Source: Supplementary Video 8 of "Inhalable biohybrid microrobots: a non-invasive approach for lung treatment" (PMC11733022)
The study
The authors use the single-flagellum green alga Micromonas pusilla (body about 1.2 µm) as a self-propelled drug carrier ("algae robot"), turn suspensions of it into an aerosol with a jet nebulizer, and test it for delivery to mouse lungs.

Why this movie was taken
It is part of the characterization of the drug-loaded version before mouse treatment. Platelet membrane-coated PLGA nanoparticles containing vancomycin were attached to the algae by click chemistry. After nebulization, the algae were observed in simulated lung fluid at 37 °C. Red is most likely the algae's own chlorophyll autofluorescence (Cy5 channel); no separate nanoparticle label is mentioned for this movie. Clips labelled 0 h and 2 h (time after nebulization) appear one after the other, so this is not one continuous recording, and the two fields need not be the same. Frame interval and playback speed are not stated. Scale bar 20 µm.

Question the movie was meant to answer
How do nanoparticle-carrying algae move in simulated lung fluid at body temperature after nebulization, and does their movement differ between the two time points?

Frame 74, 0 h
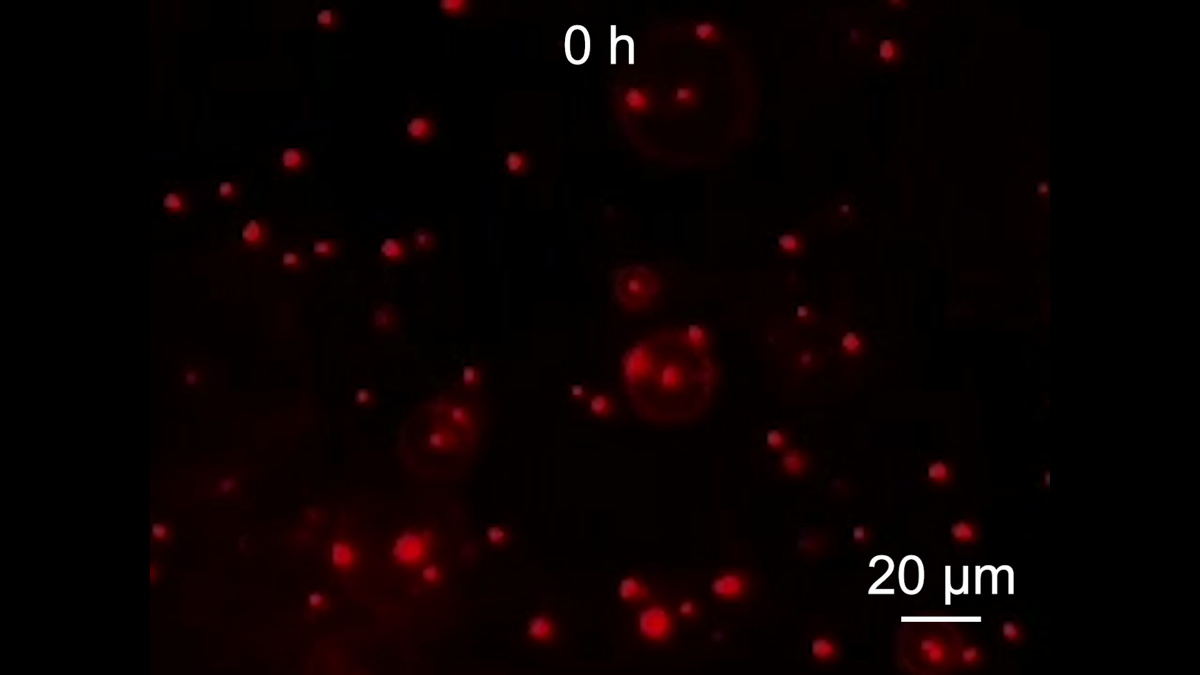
Each bright spot is most likely the chlorophyll autofluorescence of one *Micromonas pusilla* cell, or of a few close together. This tiny marine green alga packs one chloroplast, one mitochondrion and one flagellum into a body of about 1.2 µm with no cell wall. The chemically tethered nanoparticles, platelet membrane around a vancomycin-loaded PLGA core, therefore sit directly on its surface. At this size viscosity dominates and a cell cannot coast: it advances only while dynein, powered by ATP, keeps the flagellum beating. The experiment asks whether that motor still works after three burdens: the drag of the cargo, the shear of nebulization, and lung fluid at 37 °C, probably well above the alga's usual growth temperature.

Just after nebulization, many cells have kept their pigment and lie mostly as separate spots through the fluid, so aerosolization has not destroyed or massively clumped the population. A few larger, brighter spots could be small clusters or cells with more chlorophyll. The faint wide rings, some around 20 µm across, are probably defocused cells at other depths rather than vesicles. Chlorophyll shows neither the flagellum nor the cargo, and pigment can outlast motility, so only displacement in later frames can show which cells swim.

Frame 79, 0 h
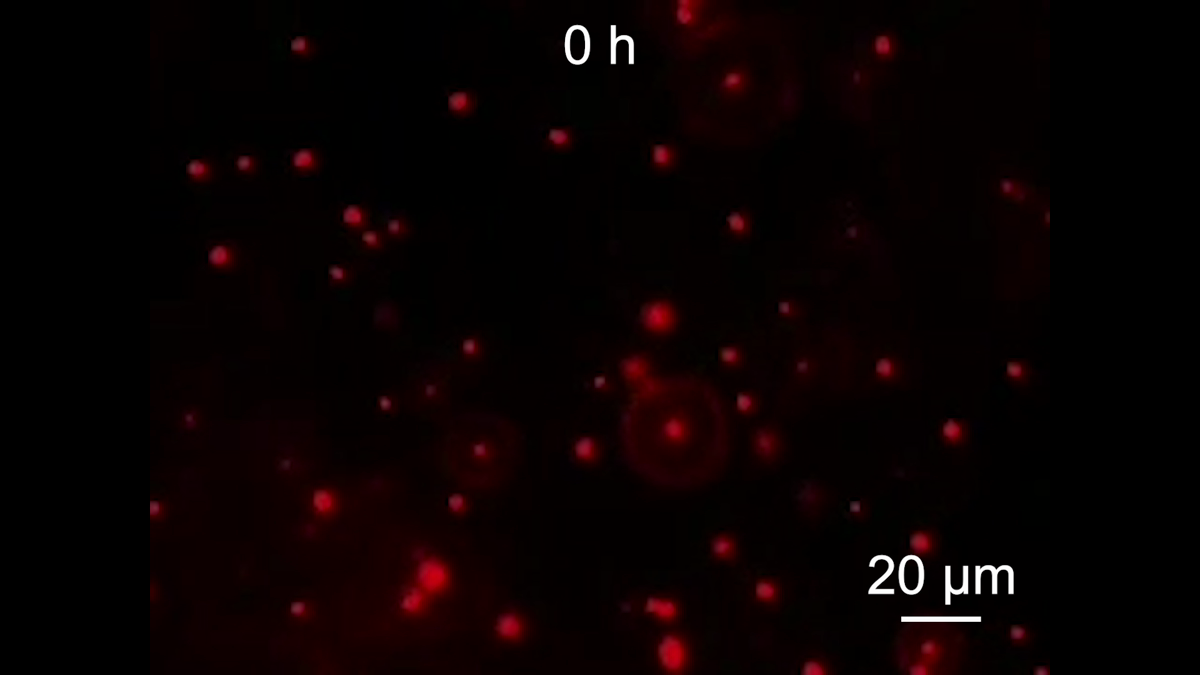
Most of the algae are swimming, so the flagellar motor has survived nebulization and still runs in 37 °C lung fluid at this first time point. Many cells advance steadily, the faster ones by about 12 µm, roughly ten body lengths. Their paths already bend, and where a bend is clear it is almost always clockwise in this view, on cells heading different ways. Chance would give both senses, so the turning probably comes from a handed propulsion or from swimming beside a surface. Neighbours pass each other in opposite directions, which a shared current cannot explain, and Brownian jitter would not hold a course. The cells also swim through depth: one halo tightens into a compact spot while another widens around its travelling cell, which supports the defocus reading. One dim spot stays put, perhaps a stuck or inactive cell.

One large bright spot, which I had thought might be a cluster, separates into two cells that end about 15 µm apart, so they were probably overlapping or only briefly touching. If these cells carry their cargo, which is unseen here, it neither stalls them nor glues them together.

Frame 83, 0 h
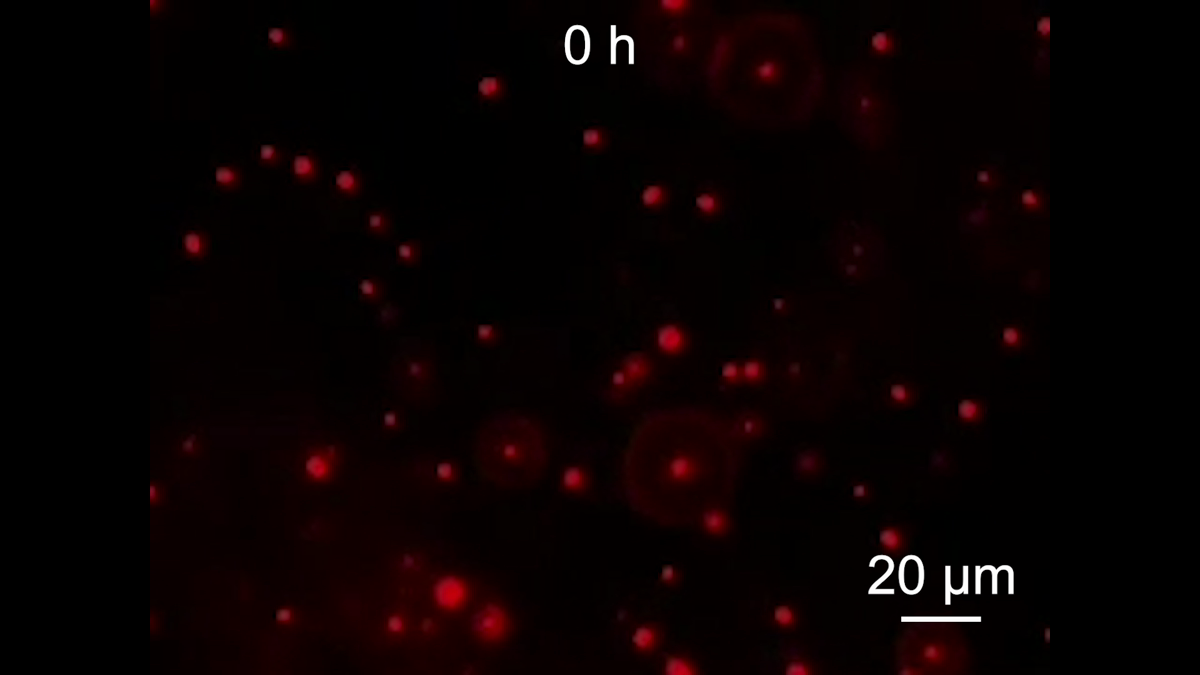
The algae keep swimming as independent units, each driven by its own flagellum, and speed now varies clearly between them. Faster cells advance steadily by about 8–10 µm while others in the same fluid move only 2 µm or so. The spread may reflect unequal motor output or unequal cargo drag, though a cell swimming up or down also looks slow here. The dim spot noted earlier still has not moved.

Close encounters do not stop them: two pairs pass in opposing directions within roughly 5 µm, with no abrupt turn. Two other pairs that start touching or overlapping end 15–17 µm apart, further evidence against strong sticking between cells, although the nanoparticles themselves remain unseen. Three haloed cells also travel about 7–10 µm with their rings centred on them, so being out of focus does not mean being inactive, but a fourth hardly moves.

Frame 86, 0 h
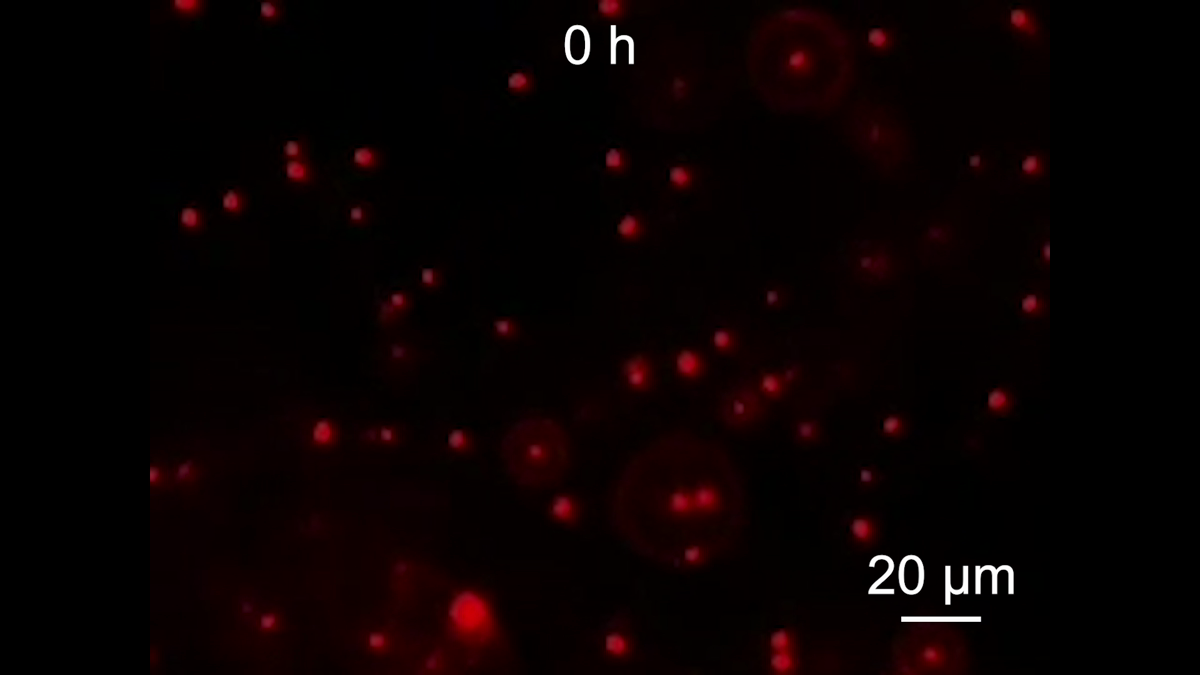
The algae keep swimming at much the same pace and show no sign of tiring, as expected if each flagellum still has a steady ATP supply. Most sharp cells advance about 6–10 µm, while one covers only about 2 µm. Courses remain independent: two neighbours that start about 5 µm apart end roughly 16 µm apart, while another pair closes from about 14 to 5 µm.

The largest bright cell and a hazier neighbour, initially about 12 µm apart, now overlap as one spot. Because cells at different depths can line up in projection, this does not show adhesion; earlier pairs that overlapped came apart.

Depth also changes. One haloed cell moves nearly 9 µm while its ring widens and fades, probably as it leaves the focal plane. The haloed cell that hardly moved before still stays in place, and its ring stays nearly constant, so it is probably held in place or idle rather than swimming vertically.

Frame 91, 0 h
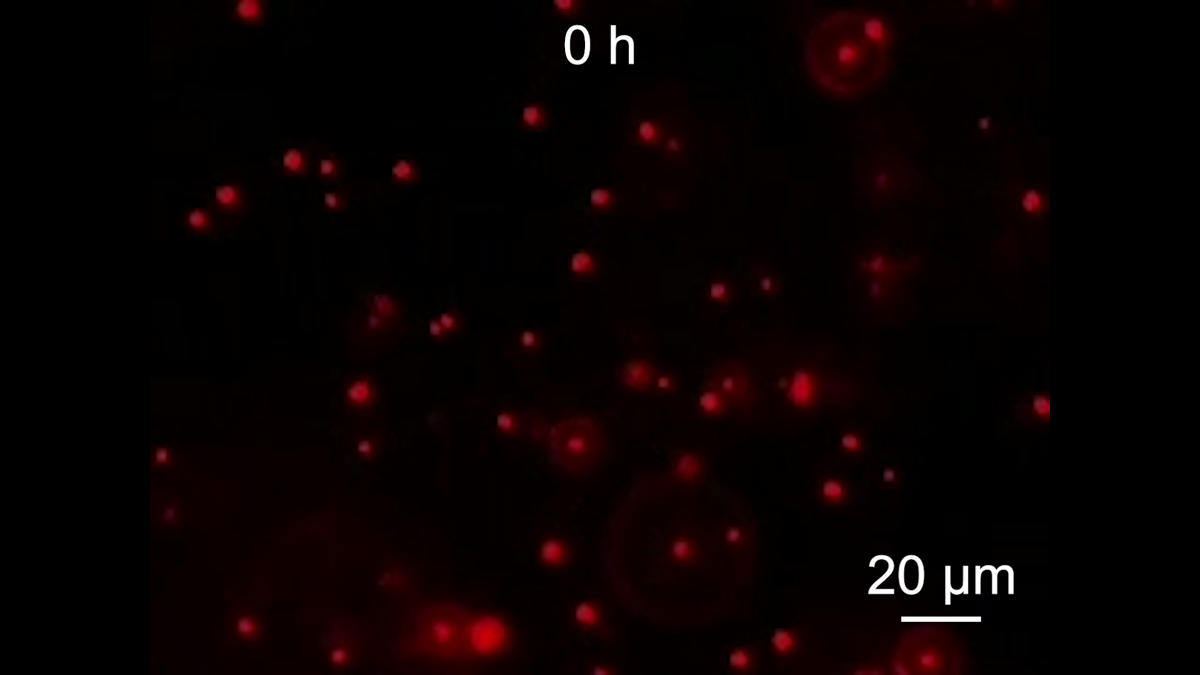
The algae keep swimming and slide past one another without sticking. The brightest cell and its hazier neighbour, overlapped in the last frame, separate to about 11 µm, so their overlap was a crossing, perhaps at different depths, rather than a bond. Two more pairs come together or overlap and then part, one ending about 12 µm apart and the other about 10 µm. A different pair has just merged into one spot, and whether it will part is still open.

Each flagellum still seems to run continuously, because the faster cells cover 10–13 µm in steady steps while others move only 2–3 µm. Cells also travel in depth: two haloed cells advance 10–13 µm as their rings shrink, probably swimming toward the focal plane, while another moves about 12 µm as its ring widens, probably swimming away. The nearly stationary haloed cell shows almost no change, consistent with being stuck or inactive.

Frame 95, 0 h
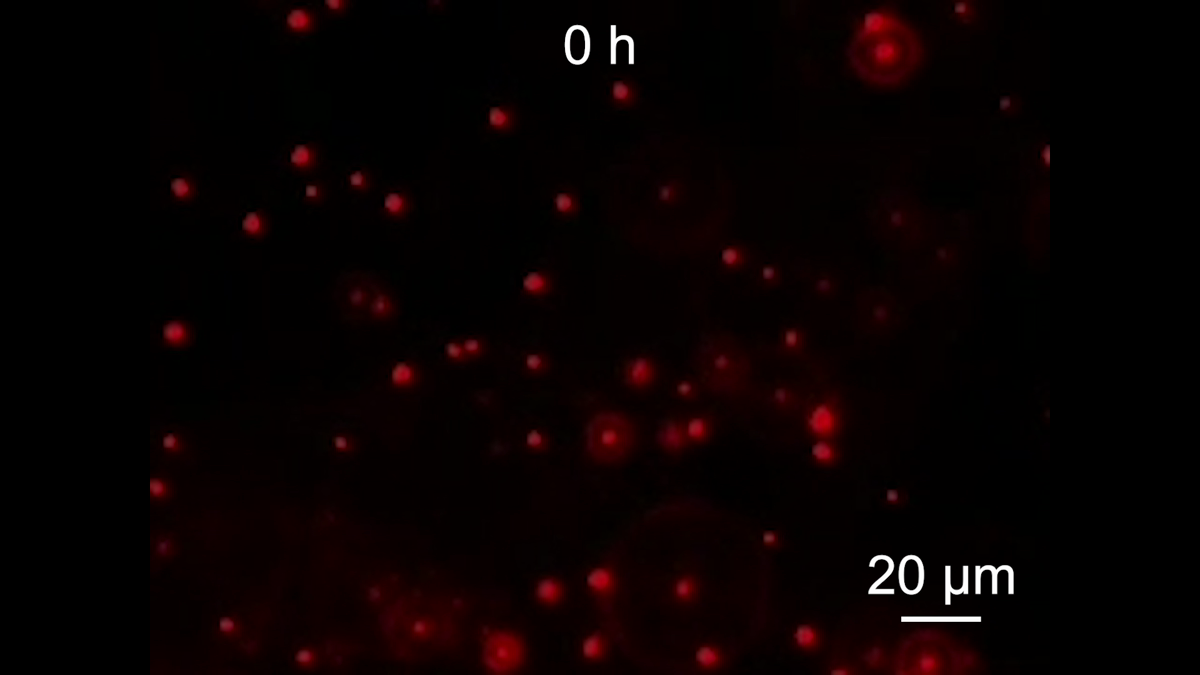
The algae still swim as separate cells, and the merge left open last time has resolved: the two cells split almost at once and end about 20 µm apart, so they were not stuck. The lower one then overlaps a different cell that swam in from about 18 µm away, which is probably another crossing. The brightest cell and its hazy neighbour also keep parting, from about 12 to 22 µm.

One pair behaves differently: two small cells overlap, reappear about 4 µm apart and advance together by nearly 9 µm. They may share a course or local flow, or be loosely linked, so weak pairing cannot be excluded here.

Thrust appears sustained, with many cells covering 8–12 µm while a few move 3 µm or less. Depth swimming continues too: one haloed cell travels about 10 µm as its ring tightens, while a dim cell covers about 12 µm as a wide ring opens around it, probably leaving focus.

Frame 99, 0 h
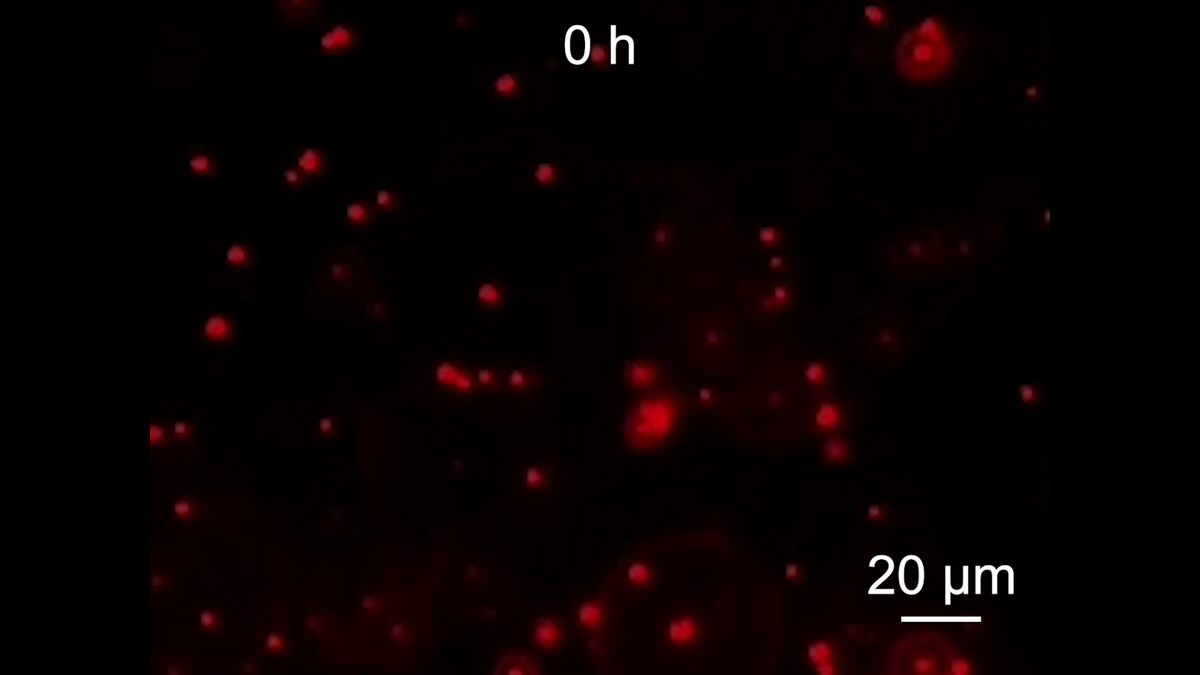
The algae still swim under sustained thrust, and their independent courses now bring three of them together in projection. Two cells about 7 µm apart overlap, then meet a haloed cell advancing about 10 µm the opposite way, and their chlorophyll signals add into one large bright patch. A cell just beside them hardly moves, so a current sweeping all of them together is unlikely. Whether the three have crossed at different depths or touched remains open; other new overlaps have just formed too.

The overlap left open earlier beside another group resolves: the large spot divides, one cell leaves by about 12 µm, and the other briefly merges with a neighbour before they separate to nearly 9 µm. This again argues against strong sticking. What is probably the earlier parallel pair advances another 8–9 µm together, but its gap widens from about 4.5 to 5.7 µm, which weakens the case for a rigid link without excluding shared flow.

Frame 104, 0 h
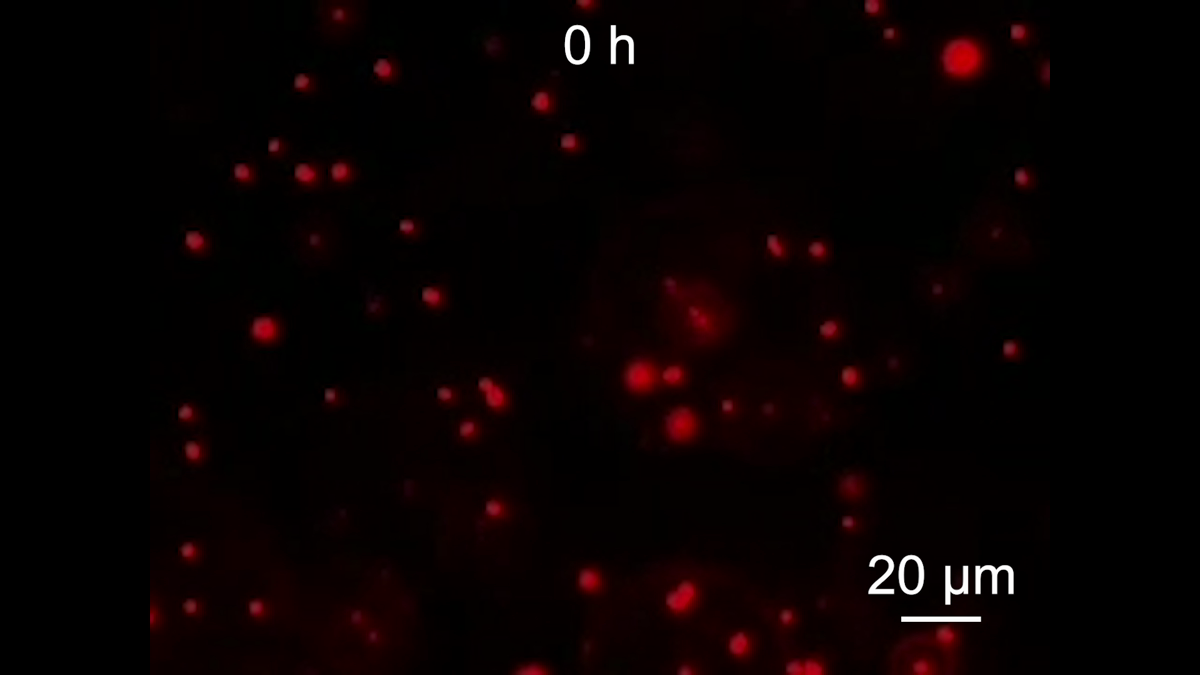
The algae again show that meeting is not sticking: the three-cell patch left open last time breaks up, so those cells were probably crossing. One haloed cell moves about 9 µm and ends clear of the group. Others swim the opposite way, past or over the neighbour that had hardly moved. The bright spot at that neighbour's position is probably an overlap with one of them, so this last pairing is unresolved.

Elsewhere a bright spot divides, and its two cells end nearly 20 µm apart, although one now overlaps a new arrival. A close pair, possibly the earlier parallel one, widens from about 6 to 10 µm as one cell outpaces the other, which further weakens the idea of a link.

Flagellar thrust also still carries cells through depth: one haloed cell travels about 10 µm while its rings collapse into a compact bright disc, probably approaching focus. The ringed cell suspected of being stuck still barely moves.

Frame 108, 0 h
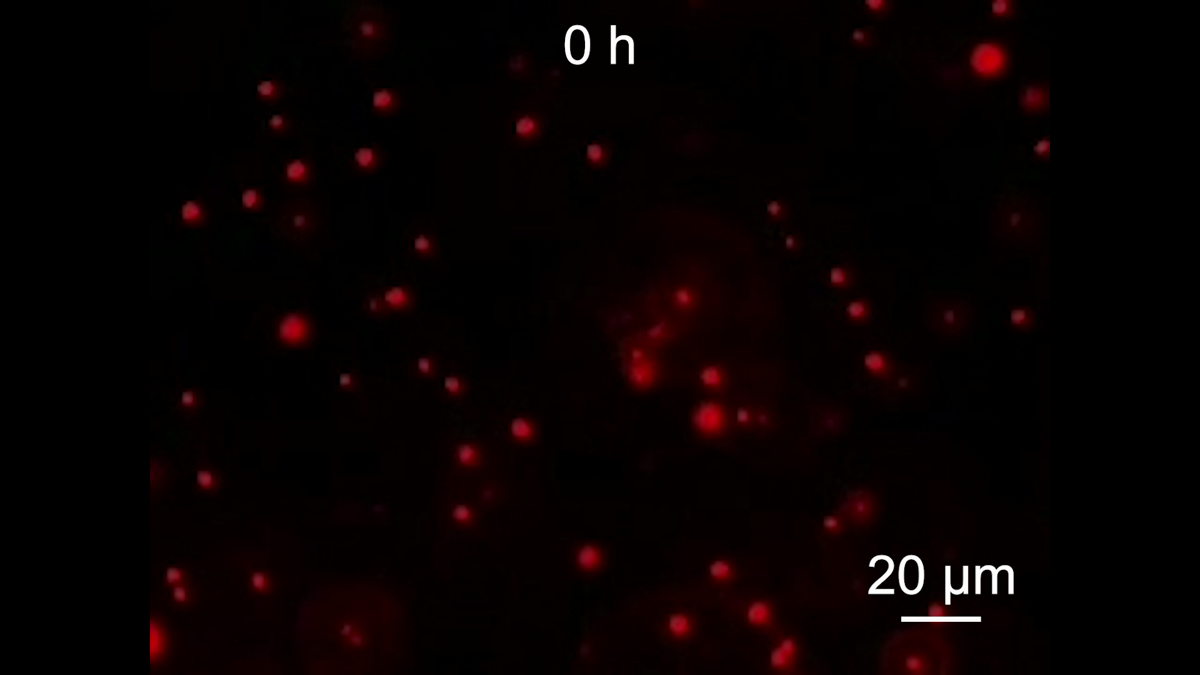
The algae keep their thrust, and steady clockwise turning has now carried several of them right round: at least six have turned through more than a full circle since the clip began, mostly on loops some 12–20 µm wide. Encounters again end in parting. Two small cells that overlapped at the start head opposite ways and finish about 20 µm apart; another touching pair separates to about 17 µm, and a third to about 9 µm. A different pair closes from about 13 µm until the cells overlap, so that meeting is open.

The pairing left unresolved beside the nearly stationary bright cell starts to change: a small spot now emerges at its rim, probably a cell moving out from in front of or behind it. The bright cell itself shifts only about 1 µm, while a neighbour moves away by nearly 10 µm, so local flow cannot explain both.

Larger bright spots are not passive: three advance about 7 µm, at least one in even steps, consistent with continuous flagellar beating. Their size could reflect defocus, more chlorophyll or more than one cell.

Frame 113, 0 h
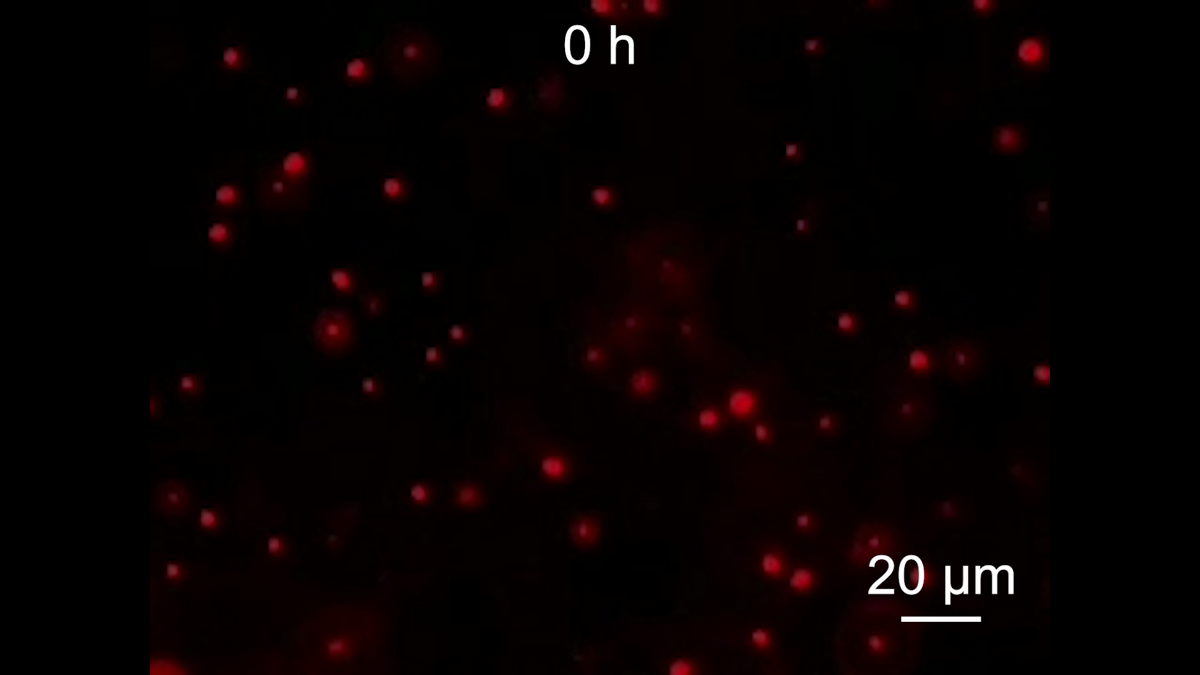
The algae resolve another two meetings by swimming on. The most strongly fluorescent cell near the loose group and a smaller neighbour start about 11 µm apart, merge completely, then emerge on changed sides about 9 µm apart. Each has travelled roughly 9–11 µm, so both flagella kept driving through the encounter. The pairing left open beside the nearly stationary cell also ends: the small spot at its rim leaves, briefly overlaps another cell, and both finish about 14–15 µm away. The slow cell shifts only about 2 µm and looks dimmer, probably because the overlapping chlorophyll signal has gone or it is leaving focus.

The ringed cell that had barely moved now swims off by about 11 µm as its ring widens. It was therefore not dead or permanently stuck; it had probably been held for a while or idling, and a cell that stays put can still own a working motor.

Some large bright spots now look like single defocused cells rather than clusters: one becomes a central point within a ring while advancing about 10 µm, and another becomes more compact over about 11 µm.

